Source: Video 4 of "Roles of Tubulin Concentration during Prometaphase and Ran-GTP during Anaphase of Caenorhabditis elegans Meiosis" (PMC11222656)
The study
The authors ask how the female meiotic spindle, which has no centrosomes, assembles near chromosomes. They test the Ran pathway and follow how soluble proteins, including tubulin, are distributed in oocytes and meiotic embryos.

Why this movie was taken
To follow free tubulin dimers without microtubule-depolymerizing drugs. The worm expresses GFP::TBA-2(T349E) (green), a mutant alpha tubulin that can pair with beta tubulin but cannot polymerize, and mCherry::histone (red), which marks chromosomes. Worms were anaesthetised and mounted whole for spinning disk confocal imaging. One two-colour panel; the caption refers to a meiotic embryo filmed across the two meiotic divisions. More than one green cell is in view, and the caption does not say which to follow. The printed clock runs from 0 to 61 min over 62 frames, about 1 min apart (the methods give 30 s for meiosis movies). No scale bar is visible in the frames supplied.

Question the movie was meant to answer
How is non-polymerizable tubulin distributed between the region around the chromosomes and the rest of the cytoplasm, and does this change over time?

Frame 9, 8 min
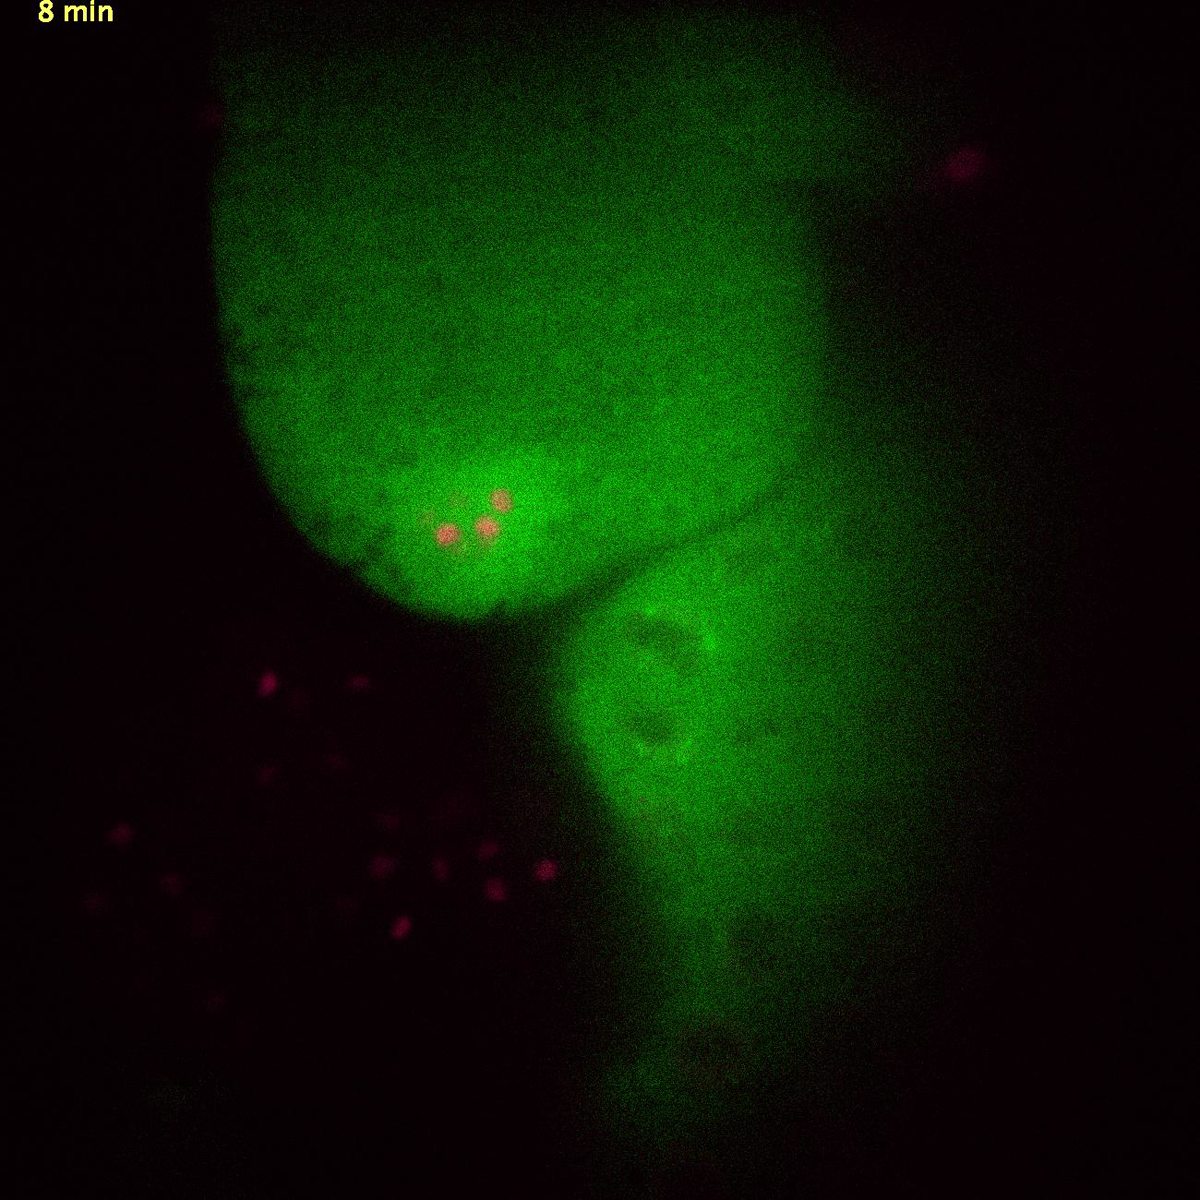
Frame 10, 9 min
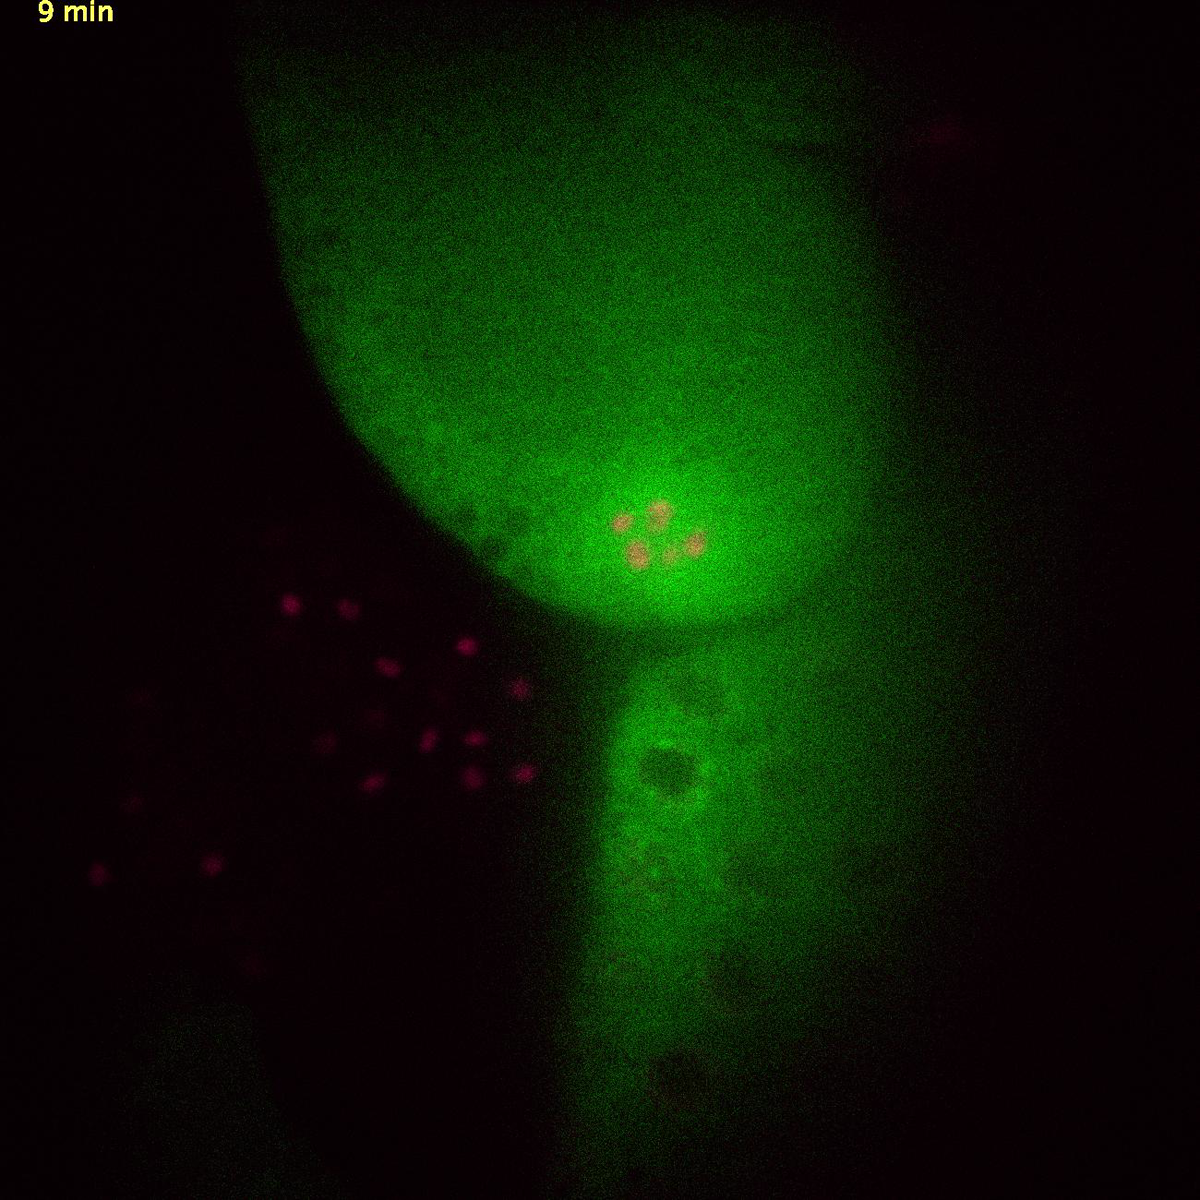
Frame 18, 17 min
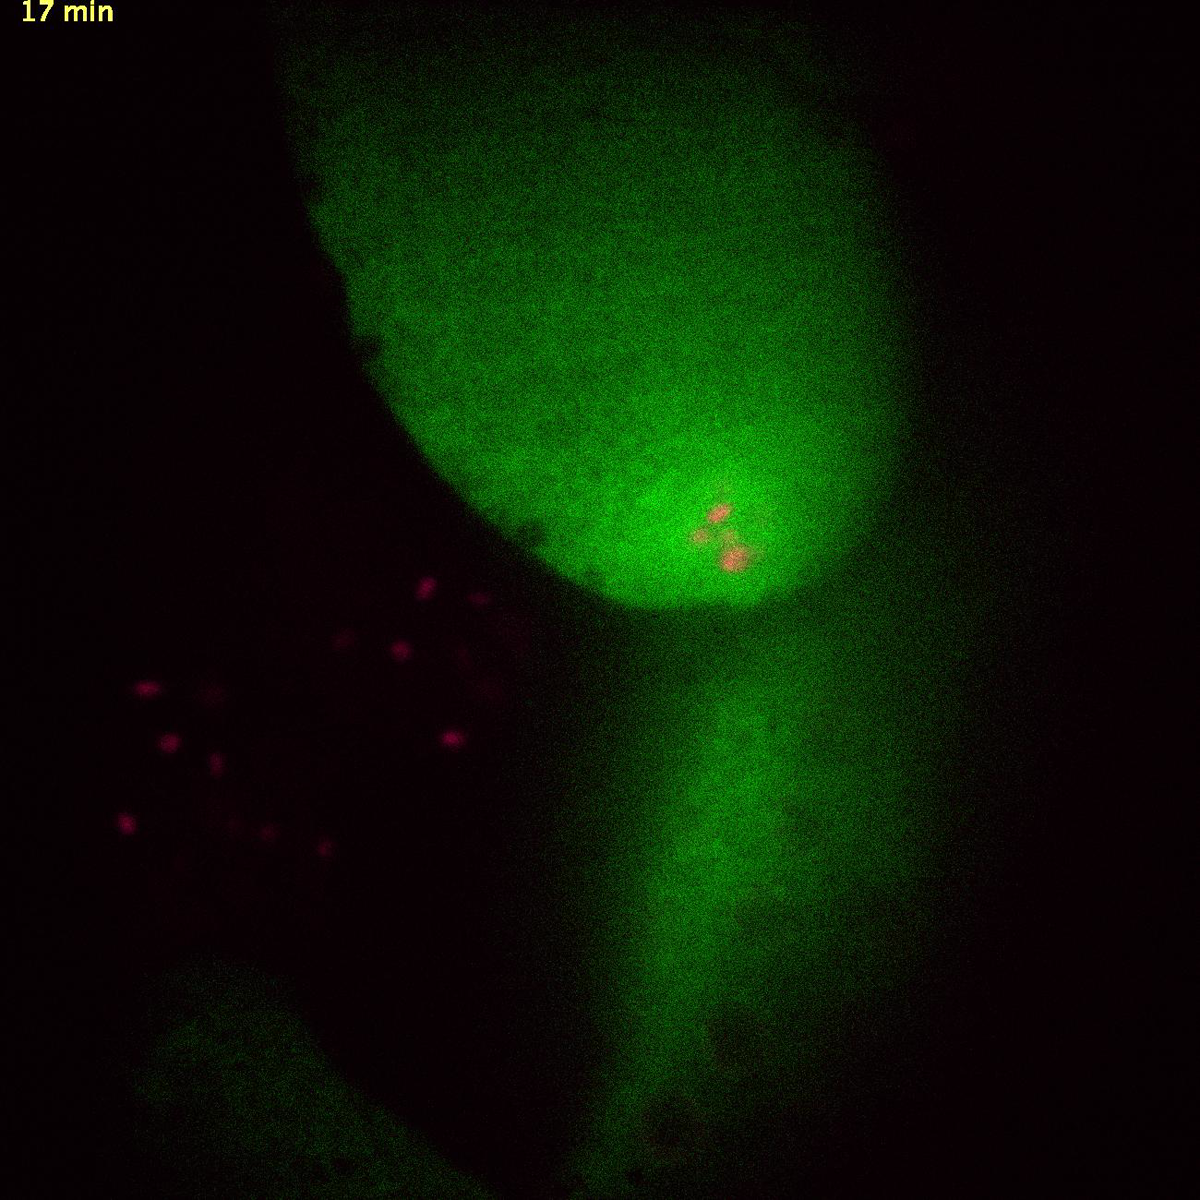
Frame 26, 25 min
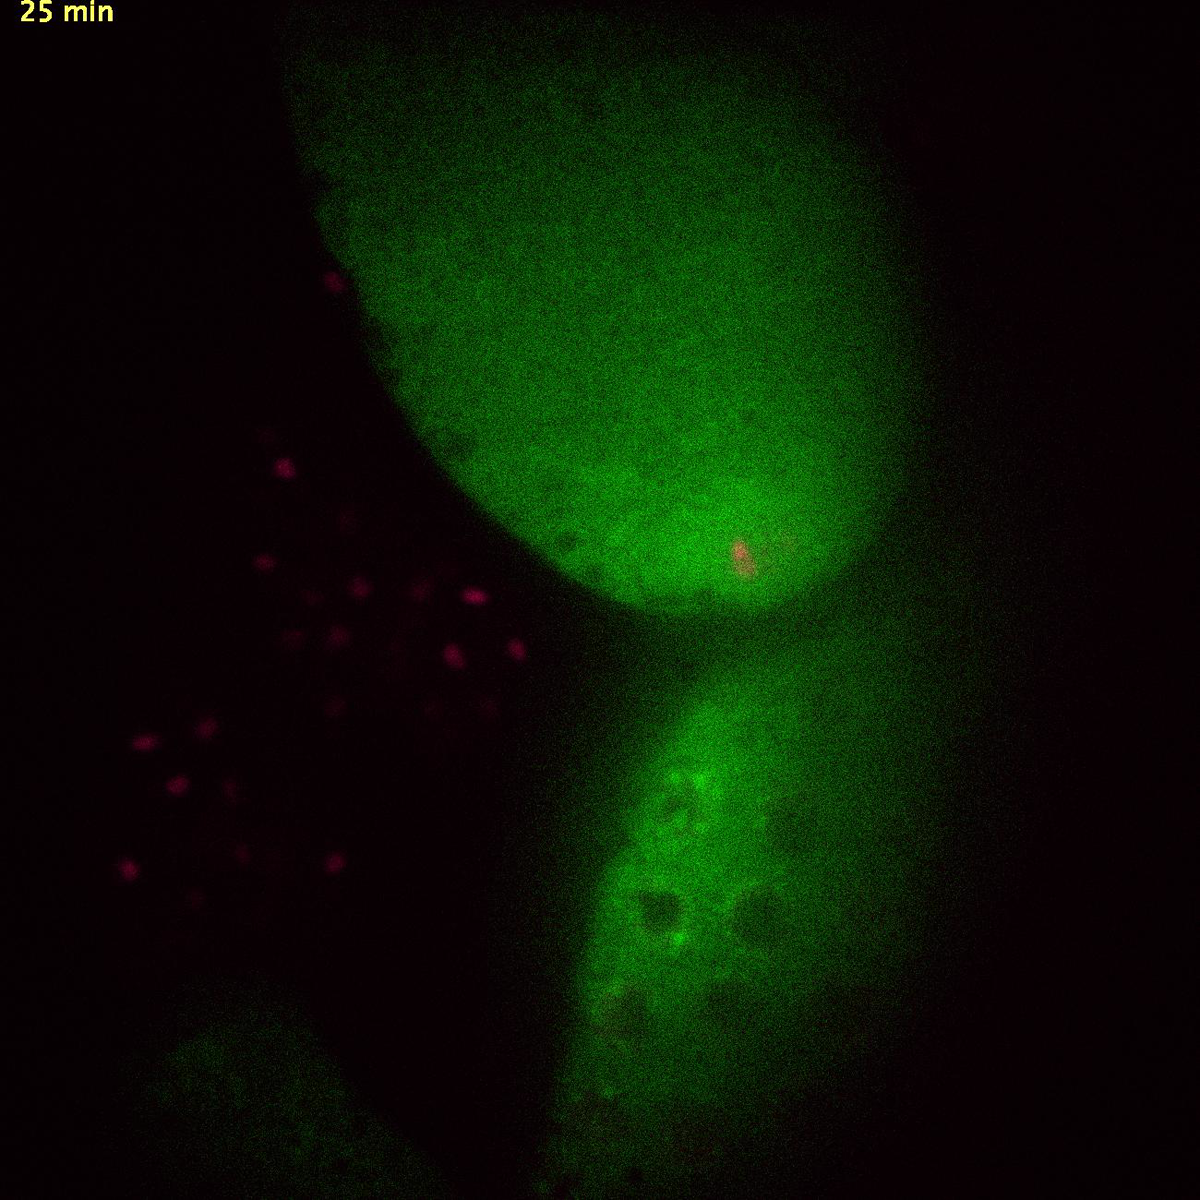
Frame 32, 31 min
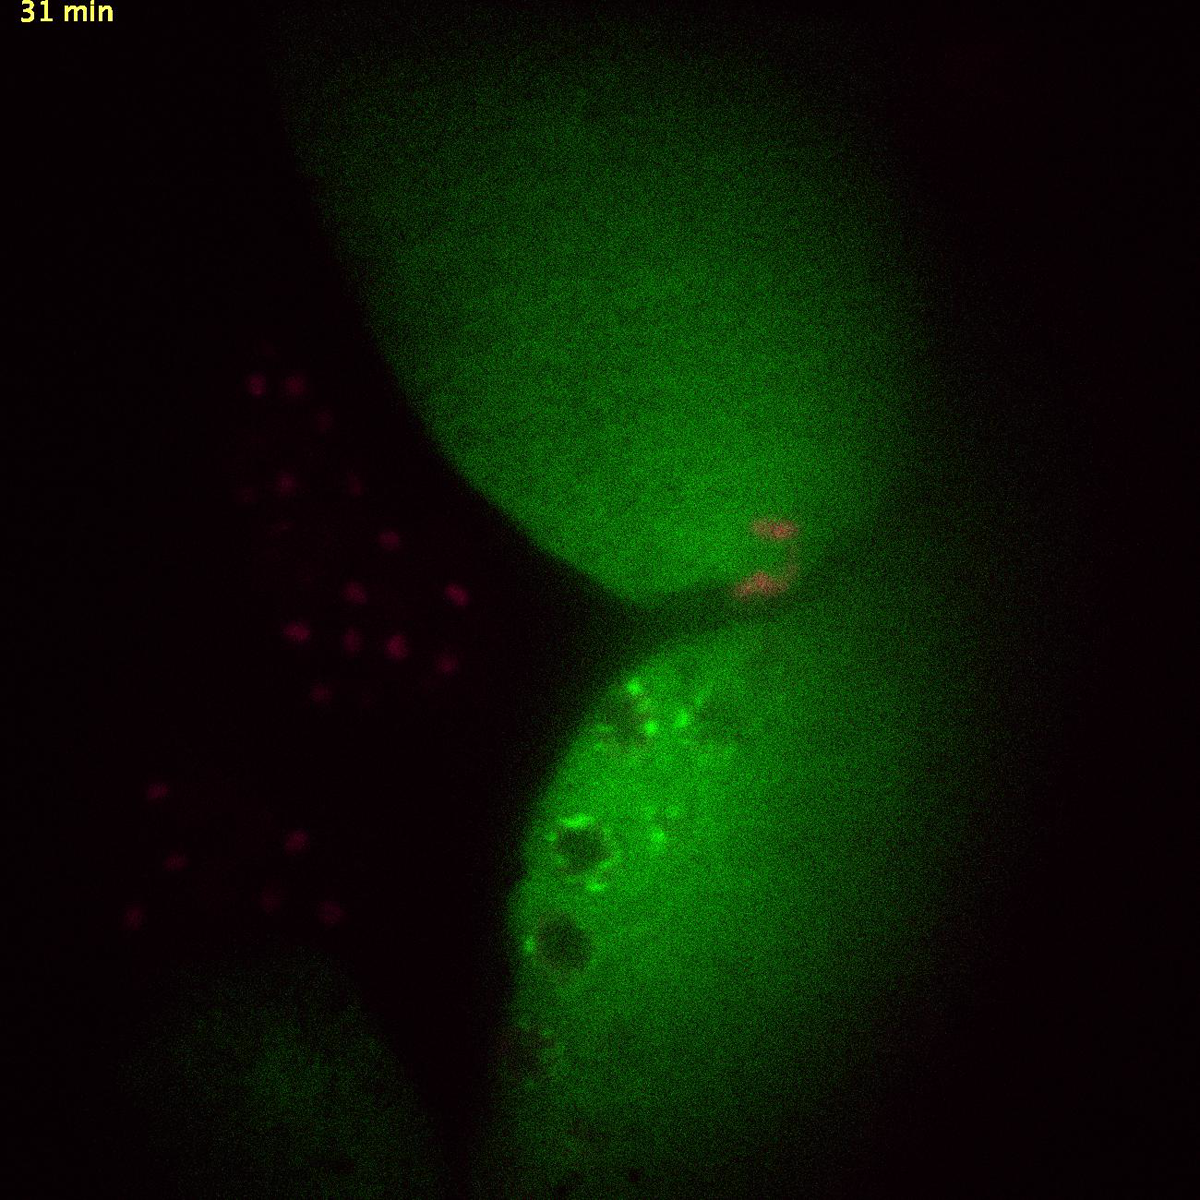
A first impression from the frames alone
Free tubulin dimer forms a cloud at both meiotic metaphases and loses it at anaphase. Seen: a zone brighter than the surrounding cytoplasm, and wider than the chromosome group, surrounds the chromosomes at 8-24 min. It fades as the homologues separate at 29-31 min and is absent at 33 min, although the retained set is sharp. It is clear again at 43-53 min and then lost around a sharp ring at 56 min. The chromosomes are darker than the zone. Established: T349E tubulin is described as unable to polymerize. Inference: the cell switches a soluble-tubulin compartment on and off with the cycle, rather than dimer binding chromatin or microtubules. The second loss is less secure because focal jumps intervene.

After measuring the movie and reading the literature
Free tubulin gathers around chromosomes, then disperses
In a worm egg, tubulin that cannot form filaments gathers around the chromosomes before each meiotic division and spreads out again as they part, which is what the authors themselves report.

The worm egg builds its spindle without centrosomes, so a local store of tubulin near the chromosomes could matter. The first reader saw a cloud of non-polymerizable tubulin at both metaphases and its loss at both anaphases. What is missing comes first: no one disrupted the ER or arrested division, z-stacks are not available, and no other movie opened covers the second division. The claim therefore rests on one egg through both divisions, and on one more, with an inert protein, through the first.

The cycle is in the pixels. The near-to-far ratio averages 1.57 at metaphase I, 1.19 at anaphase I, 1.45 at metaphase II and 1.13 after 54 min. Shading inflates these values. A same-depth reference gives 1.3-1.5, about 1.1 and 1.3 for the first three stages, and extrapolating the background gradient gives 1.08, 0.98, 1.16 and 1.02. The order survives, the amplitude does not. Two results go against a clean story: the uncorrected ratio is still 1.31 at 33 min, and the same-depth control shows no second loss, although it is unreliable near the edge. The images support the first loss: at 32-33 min both chromosome sets are sharp and no cloud is visible. Bleaching cannot explain the return at 44 min. Anaphase II itself is not directly seen, since the retained chromosome set is not in view.

The interpretation is partly supported. Chromosomes are darker than the cloud; polymerizing tubulin instead remains between separating chromosomes. An inert GFP tetramer falls from about 1.2 to 1.0 as the ER rim fades. A soluble, ER-bounded compartment is therefore likely. What fills it is less clear: neutral, positive and extra-negative versions of the tetramer fail to accumulate at nuclear breakdown, so size-based exclusion alone is doubtful.

None of this is new. This movie's caption states the cycle, the text repeats it, Figure 4D plots it, and Figures 5-8 examine ER, size and charge. The preprint says the same.

A small residue is that the cloud may fade before chromosomes part, in two of two movies. In this movie the decline is not progressive after gradient correction, and spindles shift and rotate at that time, so I give it little weight. Z-stacks aligned to first separation, with an ER marker, would settle it.

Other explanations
Binding to chromatin or a tubulin-specific spindle site: against, dark chromosomes and the same behaviour of GCN4-pLI. Charge-dependent weak retention, not tubulin-specific, is not excluded and is compatible with the compartment. Specific binding about 0.05.
Incorporation in spindle microtubules: against, the mutant is stated not to polymerize, no fibres are seen, and polymerizing tubulin in Video 1 stays bright between separating chromosomes. About 0.03.
Optics (focus, depth, shading, bleaching): it explains part of the amplitude, as gradient correction reduces metaphase I to 1.08. Against it as whole cause: sharp chromosomes without cloud at 32-33 min, recovery at metaphase II, and free histone flat near 1 in the paper's plot. About 0.07 for the first cycle; 0.2 for the second loss in this movie alone.

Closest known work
PMC11222656 (source, opened by passages and figures): same movie, same cycle, same inference, quantified. PMC11042349 (preprint, opened by passages): the same statement and the same movie, there numbered Video 5. PMC12495482 (opened by passages): forces ER into the metaphase I spindle and widens it; the passages read do not follow soluble tubulin at anaphase. Schweizer et al. 2015 is cited by the source for an ER envelope in mitosis; not found or opened. Nothing in the main finding is left as new.

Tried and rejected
Depth-matched edge control: unreliable late. Gradient extrapolation: probably over-corrects at metaphase I, as the cloud's skirt may reach the fitted region (inference). Video 5 frames 26-43: not used, moving egg and unstable automatic centre. Main frames 1-8 set aside (ovulation); frame 7 gave 0.92 with poorly focused chromosomes. Whether the 56-61 min ring is one anaphase II set or the whole set is unsettled: at 61 min it lies in a separate bleb beside the first polar body and no retained set is in view, so 'anaphase II' is not directly seen here.

